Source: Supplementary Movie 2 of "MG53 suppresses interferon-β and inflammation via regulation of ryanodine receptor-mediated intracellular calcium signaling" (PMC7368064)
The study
The authors ask whether MG53 (TRIM72), a TRIM protein known for cell membrane repair in muscle, has a role in macrophages and the innate response to viruses. They use the human monocytic line THP1, stably carrying either a control shRNA (sh-control) or an shRNA against MG53 (sh-MG53), and examine calcium signalling among other things.

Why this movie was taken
It is one of two movies of live-cell calcium imaging that accompany the calcium traces. Cells on a glass-bottomed dish were loaded with the calcium indicator Fluo-4-AM (green, brighter when calcium rises) and imaged on a confocal microscope in a balanced salt solution. There is one panel, with no label, clock or scale bar in the frames seen. The caption does not say whether these are sh-control or sh-MG53 cells, or whether EGTA (extracellular calcium chelator) or ATP (a stimulus) was present; the related experiments used each of these. Frame interval and scale are not given.

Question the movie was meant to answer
Does calcium change over time in individual cells, in how many of them, and with what pattern?

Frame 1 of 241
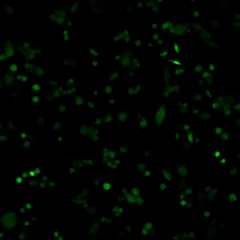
These THP1 monocytic cells hold cytosolic calcium near 100 nM at rest, as most cells do, by pumping it out across the plasma membrane and into the endoplasmic reticulum. Calcium rises when store channels (IP3 or ryanodine receptors) open or when it enters from outside. ATP would act through P2Y receptors that release stores and P2X channels that admit calcium; EGTA would remove the entry component. In macrophages such signals feed into cytokine and interferon responses, so the experiment asks whether MG53 sets how readily individual cells produce them.

Most cells here appear to be near rest, with dim, fairly even Fluo-4 signal, while a few small round cells and two narrow spindle-shaped ones are several times brighter. Those could be cells caught during a calcium rise, but Fluo-4 is a single-wavelength dye, so heavier loading, a thicker rounded cell body or a damaged, calcium-loaded cell would look the same. Only a change within the same cell can separate these. The population is mixed: many cells are compact and round like monocytes, whereas others are spread or elongated, probably having attached and moved toward a macrophage state. Some sit in clusters, where a signal passing between neighbours, such as released ATP, could be detected.

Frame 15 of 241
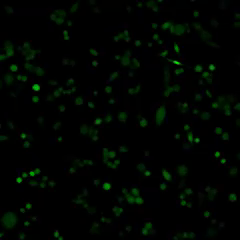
Several individual cells are now raising their cytosolic calcium, each on its own schedule. One member of the lower central cluster is half risen by frame 7. The upper cell of the round pair follows by about frame 9, while its close neighbour stays flat, and a dim small cell beside a narrow elongated one is bright by frame 10. A small central cell climbs by frame 13, and a larger elongated cell low in the field and a small round cell to the right of the bright spindle are rising at 15. Focus drift or uneven illumination would have changed neighbours together, so these are probably real calcium rises, from store release, entry or both.

The scattered timing argues against a strong, simultaneous ATP response, and the silent neighbour gives no sign of a signal passing within the pair. It fits each cell crossing its own release threshold. Almost none has recovered yet, so brief spikes cannot be told from sustained rises.

Most cells that began bright, including the brighter spindle cell, remain so, which favours dye loading, shape or steadily high calcium. A few, including one chain cell, one of a close pair on the right and a cell in a lower cluster, have lost about 30% of their signal, so they were probably caught recovering from an earlier rise.

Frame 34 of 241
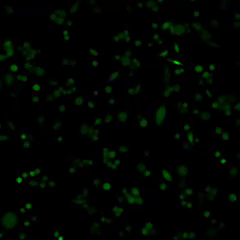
The cells that rose earlier are now bringing their calcium back down, so these are transients and not permanent loading or damage. The small cell beside the elongated one holds high calcium to about frame 21, then falls close to its starting level by frame 31. The central cell declines to near its own start, and the upper cell of the round pair is back at its frame 1 brightness by 34. The larger elongated cell recovers more slowly.

A new responder, the larger round cell near the bright spindle, shows the shape best: it jumps between frames 15 and 18, stays high to about frame 25, then fades more slowly. Fast release or entry through open channels, followed by slower clearance by SERCA and plasma-membrane pumps, would give this asymmetry. Its smaller neighbour had begun rising first, peaks at about frame 18 and then dims. A signal passing between these two is therefore possible, though two independent responses would look the same.

A cell in the cluster at the left edge begins brightening by about frame 28. Most others stay flat, so activity remains sparse, and the source of the calcium is still unresolved.

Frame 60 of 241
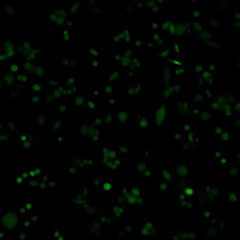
New cells keep taking their turn at a calcium transient while earlier responders recover. A cell in the upper-right group shows the largest rise so far: dim at frame 34, it is strongly bright by frame 38, falls through frames 43 and 47, and is near its starting level by about frame 51. Such a quick jump and slower fall again fits channel opening followed by pump clearance, and full recovery argues against membrane damage. A narrow cell beside the large spread cell in that group rises by about frame 43, but the large cell stays flat, so a passed signal is possible but unsupported.

Low in the field, a round cell in a small cluster starts up near frame 51 and remains high at frame 60 without recruiting its neighbours; a separate round cell climbs more modestly. The left-edge cell has fallen back, and the larger round cell near the spindle has faded further. No responder has clearly fired twice, so repeated oscillation is not yet shown.

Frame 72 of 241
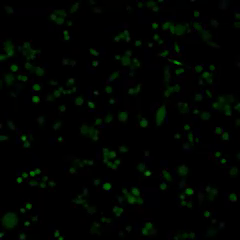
Calcium clearance now dominates in the cells that fired last, while a few others begin their own rises. The round cell in the small lower cluster loses calcium gradually from frame 60 to 72 but stays above its cluster mates. It still holds about half its rise 12 frames after its peak, when the earlier large responder in the upper-right group had cleared most of its own, perhaps because of continued entry or weaker pump clearance. The separate round cell nearby gives back nearly all of its modest rise, and the narrow cell beside the large spread cell comes down close to that cell's level.

Three round cells start at different times: one at the edge of the upper-right group by about frame 62, then one on the left and one below centre around frames 68 to 72. The left one is the lower member of the round pair, so it fires some 60 frames after its upper partner, too late for rapid spread through contact. The cell below centre sits beside a dim cell that does not respond. This staggered, sparse firing still favours cell-by-cell triggering over a shared stimulus. It cannot separate store release from entry, and repeat firing in one cell remains undemonstrated.

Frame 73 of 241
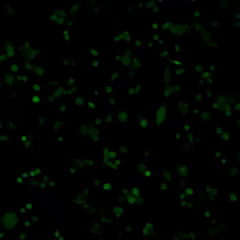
No cell clearly starts or finishes a calcium transient in this single frame step. The small round cell below centre still holds the high calcium it reached around frames 68 to 72, and its larger, dimmer neighbour remains quiet. The round cell in the small lower cluster is also still above its cluster mates, so its slow clearance is unfinished.

Many cells across the field, responders and quiet ones alike, look slightly dimmer and blockier at once. That is most likely a video-compression step and not a synchronised fall in calcium, because pumps in unconnected cells would not be expected to speed up together.

The lack of change fits the earlier responses, which rose over a few frames and fell over many. Channel opening and pump clearance are therefore both slow relative to one frame here, and a one-frame change in brightness should not be counted as a new response.

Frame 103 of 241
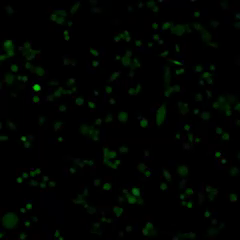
Calcium transients now recur in cells that have already fired, so some of these cells clear their calcium, rearm and fire again. The strongest is the upper cell of the left-side round pair: high around frame 15 and long since recovered, it stays low until about frame 93, is strongly bright by 98 and holds through 103. On the right, the small cell beside the elongated one, which fired near frame 10, flares again near frame 80 and soon fades. The left-edge cell that peaked near frame 30 fires again by 103. Their intervals are roughly 65 to 90 frames, and each cell keeps its own phase. Time to refill calcium stores or recover from channel inactivation probably sets this wait.

The lower cell of the round pair, which rose around frames 68 to 72, has cleared about two-thirds of its calcium by 88. The upper cell's rise comes more than 20 frames after the lower one's, so rapid passage through contact is unlikely.

Another right-hand cell peaks near frame 88, then declines, and a member of the small lower-right cluster rises by 88 and is still elevated. Most cells stay flat, with no sign of a simultaneous dish-wide response.

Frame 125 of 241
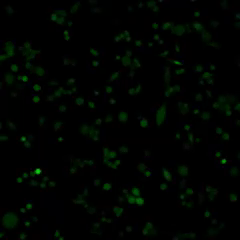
Calcium transients continue in sequence through some close neighbours, while more cells fire again. In the left-side pair, the upper cell clears most of its calcium by about frame 114, and the lower one, which fired around frame 72, makes a smaller second rise at 114 to 116. A small cell just beyond the pair climbs from about frame 107, stays high through 114 to 118, and is falling by 125. On the right, one cell of a close pair fades while its partner, low until at least frame 114, is strongly bright by 118. In the lower central cluster, the member that fired near frame 10 rises again between 121 and 125.

A slow paracrine signal such as released ATP is possible, but crowding could produce the same pairings by chance. The lag within the left-side pair was some 60 frames the first time and is about 15 now, which a fixed relay from one cell to the other would not give, and many adjacent cells never respond.

A cell in the lower-left chain starts by about frame 121 and is among the brightest by 125, with its chain mates flat. The left-edge cell and the lower-right cluster member have recovered.

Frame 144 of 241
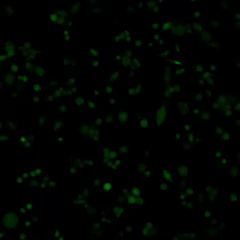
Calcium transients keep returning to cells that fired before, now including an elongated cell, so repeat firing is not limited to compact, monocyte-like cells. The elongated cell low in the field made a weaker rise near frame 20. It climbs again by frame 128, peaks near 131 and is mostly recovered by 144. The oval cell in the upper-right group, the large responder of frame 38, jumps between frames 125 and 128 to almost the same height and clears most of its calcium by 135. The two peaks are 88 frames apart, so this cell probably refills its stores fully between them. Its clearance is quicker than the elongated cell's, probably reflecting briefer channel opening or stronger pumping.

The solitary round cell left of the lower central cluster also repeats. It rose modestly around frame 58, climbs again around 135, peaks near 139 and is slowly falling at 144, so close contact is not required. A cell in the upper-left cluster also rises by 135. The bright lower-left chain cell and the right-hand pair's late responder have largely recovered. Most cells remain flat, so these pulses still look locally triggered, with store release and entry unresolved.

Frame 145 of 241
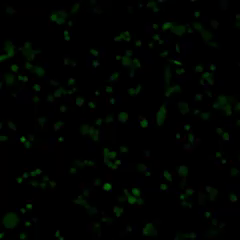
No cell clearly begins or ends a calcium transient in this single step. The solitary round cell left of the lower central cluster is still well above its resting level but has been falling slowly since its peak near frame 139, so its pumps are already outpacing release and entry. The two brighter members of that cluster also stay elevated, and the bright cell in the upper-left cluster remains slightly above its neighbours as it clears.

Many unconnected cells, quiet and active alike, look slightly dimmer and blockier together, as they did at frame 73. The repeat exactly 72 frames later strengthens the reading of a periodic video-compression refresh and not a shared fall in calcium. Small dips seen only at this step, such as in the third member of the lower central cluster, should therefore not be counted as clearance. The repeat intervals of individual cells differ from this 72-frame step and start at many phases of it, so the refresh does not create the repeated firing. Firing remains sparse and unsynchronised.

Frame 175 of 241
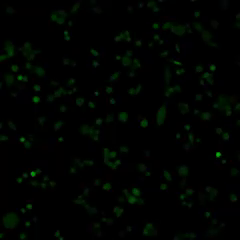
Calcium firing picks up late in this interval, mostly in cells that have fired before, while the older responders finish clearing. The solitary round cell near the lower central cluster keeps losing the calcium it has been clearing since frame 139 and is near its plateau by 160 to 165, so its rise was a transient and not damage. The small right-hand cell beside the elongated one flares near frame 160, its third time, about 80 frames after its last. One of a close pair on the left climbs by 165, as does the small round cell at the edge of the upper-right group that also fired near frame 62.

Three widely separated cells all turn on between frames 165 and 170 and stay high at 175: the lower cell of the left-side round pair, a lower-left chain member and a small right-hand cell. The first and last had fired before, the right-hand one at frame 88. Such near-coincidence could reflect a weak shared trigger, but independently cycling cells will sometimes coincide, and most cells stay flat. The chain member is not the one that fired around frame 125 but its immediate neighbour, so adjoining cells here fire separately.

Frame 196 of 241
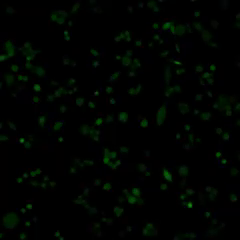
More cells fire calcium transients in this interval than in most earlier ones, and many are repeats. An oval left-side cell jumps between frames 179 and 182, then returns close to its starting level by 196, so channels opened quickly and pumps cleared more slowly. The small central cell that fired near frame 16 peaks again near 189, and the left-edge cell makes its third brief rise near 190. The elongated cell low in the field and the lower-right cluster member, which fired near frames 131 and 96, are high again by 196. One member of the lower central cluster peaks near 189 and is fading.

Some pairs again fire in sequence. The small right-hand cell fades while its neighbour, last bright near 119, rises by 182 to 185. In the upper-right group, the narrow cell that fired around frame 47 lights by 182 and the cell beside it by 189. Released ATP could link such pairs, but the right-hand pair's lag was about 30 frames last time and is about 16 now, and busier firing makes chance pairings likelier.

The three cells that switched on together before 175 clear at different rates, so even a shared trigger would leave recovery cell-specific.

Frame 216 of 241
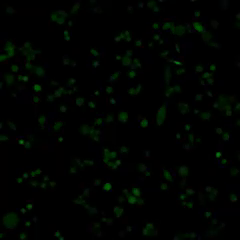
The oval cell in the upper-right group fires a third time, so repeated calcium release in single cells is now clear. Its peaks near frames 39, 127 and 210 are 88 and 83 frames apart and of similar height, as expected if its stores refill and rearm between pulses. The solitary round cell just above the lower cluster also repeats, jumping between frames 203 and 206 after peaks near 58 and 139. A small cell below the upper-central group, silent until now, rises by 209.

These three widely separated cells rise within a few frames of one another. A weak shared trigger remains possible, but with this many cells cycling, coincidence is just as likely, and neighbours between them stay flat. By 216 both the oval and the round cell have lost more than half or about half of their rise, so their clearance differs only modestly.

The upper cell of the left-side round pair makes a weaker third rise near 202, a small cell further down the left side peaks near 200, and the small right-hand cell brightens again by 214. The elongated cell loses most of its calcium by about 209, and the lower-right cluster member and the lower central responder also fade.

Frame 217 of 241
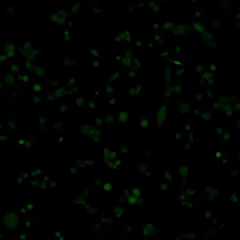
No cell clearly begins or ends a calcium transient in this step. The round cell just above the lower cluster is still above rest but has lost more than half of its rise about ten frames after firing, so its pumps are outpacing release and entry. The bright left-side cell, the small right-hand cell and the two bright members of the lower cluster stay high.

Many unconnected cells dim together, again exactly 72 frames after the last such step, which fits the periodic compression refresh. The drop is uneven: an oval cell left of centre nearly vanishes, and the upper-right oval cell and the small right-hand cell's neighbour fall sharply, while others hardly change. Pumps would be unlikely to act so abruptly in scattered cells at the refresh. The oval cell left of centre and the neighbour had shown no change for several frames beforehand, so they had probably cleared their calcium earlier while the video kept outdated brightness. The upper-right oval cell was already falling, so there the step only exaggerates real clearance. Slow or incomplete recovery seen before a refresh may therefore overstate differences in pumping or channel opening. The timing of the rises, and so the repeat firing, is less affected.

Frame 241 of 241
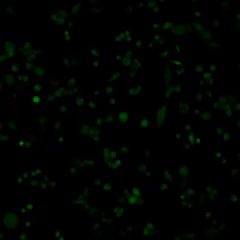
Individual cells keep repeating their calcium transients to the end of the movie. On the left, the lower cell of the round pair, dim through frame 233, is strongly bright by 237 and still high at 241, after earlier peaks near 74 and 170 and a weaker one near 116. The bright cell just above it loses calcium gradually. On the right, the small round cell that fired near frames 16, 81 and 161 is up again by 241, its fourth rise, each 65 to 80 frames after the last. The narrow cell beside it makes a slight rise by 228 and a further one from about 237. The left-edge cell peaks near 232, also for the fourth time, and one in the upper-right group rises by about 225 and declines slowly.

A delayed local signal such as released ATP could link such neighbours, but their lags vary between rounds, so independent cycles are at least as likely.

The small right-hand cell and the round cell above the lower cluster lose calcium gradually, without another refresh jump, supporting real pump clearance.

Overall, a minority of cells produced staggered transients, many repeating with waits of tens of frames, with no sustained dish-wide response. Store release versus entry and any effect of MG53 cannot be determined here.

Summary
THP1 cells keep cytosolic calcium low by pumping it into stores and out of the cell. Opening store or plasma-membrane channels raises calcium, and so Fluo-4 signal, until clearance catches up. Most cells here stayed near rest, while a minority fired at staggered times and often fired again. At least six were rising by frame 15, and most had largely recovered by 34. The upper-right oval cell gave similar large pulses at frames 39, 127 and 210. Other repeaters include a left-edge cell (30, 103, 190, 231), a small right-hand cell (16, 81, 161, 241), the solitary round cell (58, 139, 208) and an elongated cell (about 20, 131, 198). Rises typically took about 5 frames, and half of each rise was lost in about 9. Compression refreshes at frames 73, 145 and 217 dim many cells together and distort some decay times. Cells that never fired ended about 30% dimmer.

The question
The movie answers most of it. Calcium clearly changes within individual cells: about 33 of 169 cells (20%) made at least 63 rises. Eighteen of them fired two or more times and nine fired three or four times, with a median wait of 81 frames (middle half about 65 to 100). The pattern is repeated, abrupt pulses with slower recovery, each cell keeping its own phase, with no sustained dish-wide response. These counts are minimums, because clusters overlap, compression hides weak events and long intervals do not fit in the movie. Without a clock, rates in seconds are unknown. With neither genotype nor treatment stated, the movie alone cannot show store release versus entry, or any effect of MG53. Staggered firing does not exclude added ATP, since low ATP or UTP can induce calcium oscillations in macrophages [PMC4245916].

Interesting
The companion movie, measured the same way, shows one slow rise among 164 cells. This movie is therefore far more active, but its caption does not say which genotype or treatment differs. Confidence in the difference is high; its cause is unknown. Label the conditions and repeat over several dishes.

The similar height and spacing of the oval cell's pulses suggest that stores refill and rearm between them. Confidence in repetition is high, in the mechanism low. Block SERCA, IP3 or ryanodine receptors, or store-operated entry, and see whether the interval changes.

Neighbours sometimes fire in sequence, but close pairs coincided no more often than when each cell's event times were shifted at random (16 pairings against 15 expected). Local ATP signalling is thus unsupported, though a weak effect could be missed. Apyrase or P2 receptor blockers would test it.

Firing was more frequent in the last third (29 rises, against 17 in each earlier third), even as quiet cells dimmed. Quiet cells in the companion movie kept their signal, so bleaching alone explains the dimming only if illumination or loading differed. Dye loss or falling resting calcium are alternatives. Confidence is low; vary the laser dose and use a ratiometric indicator.

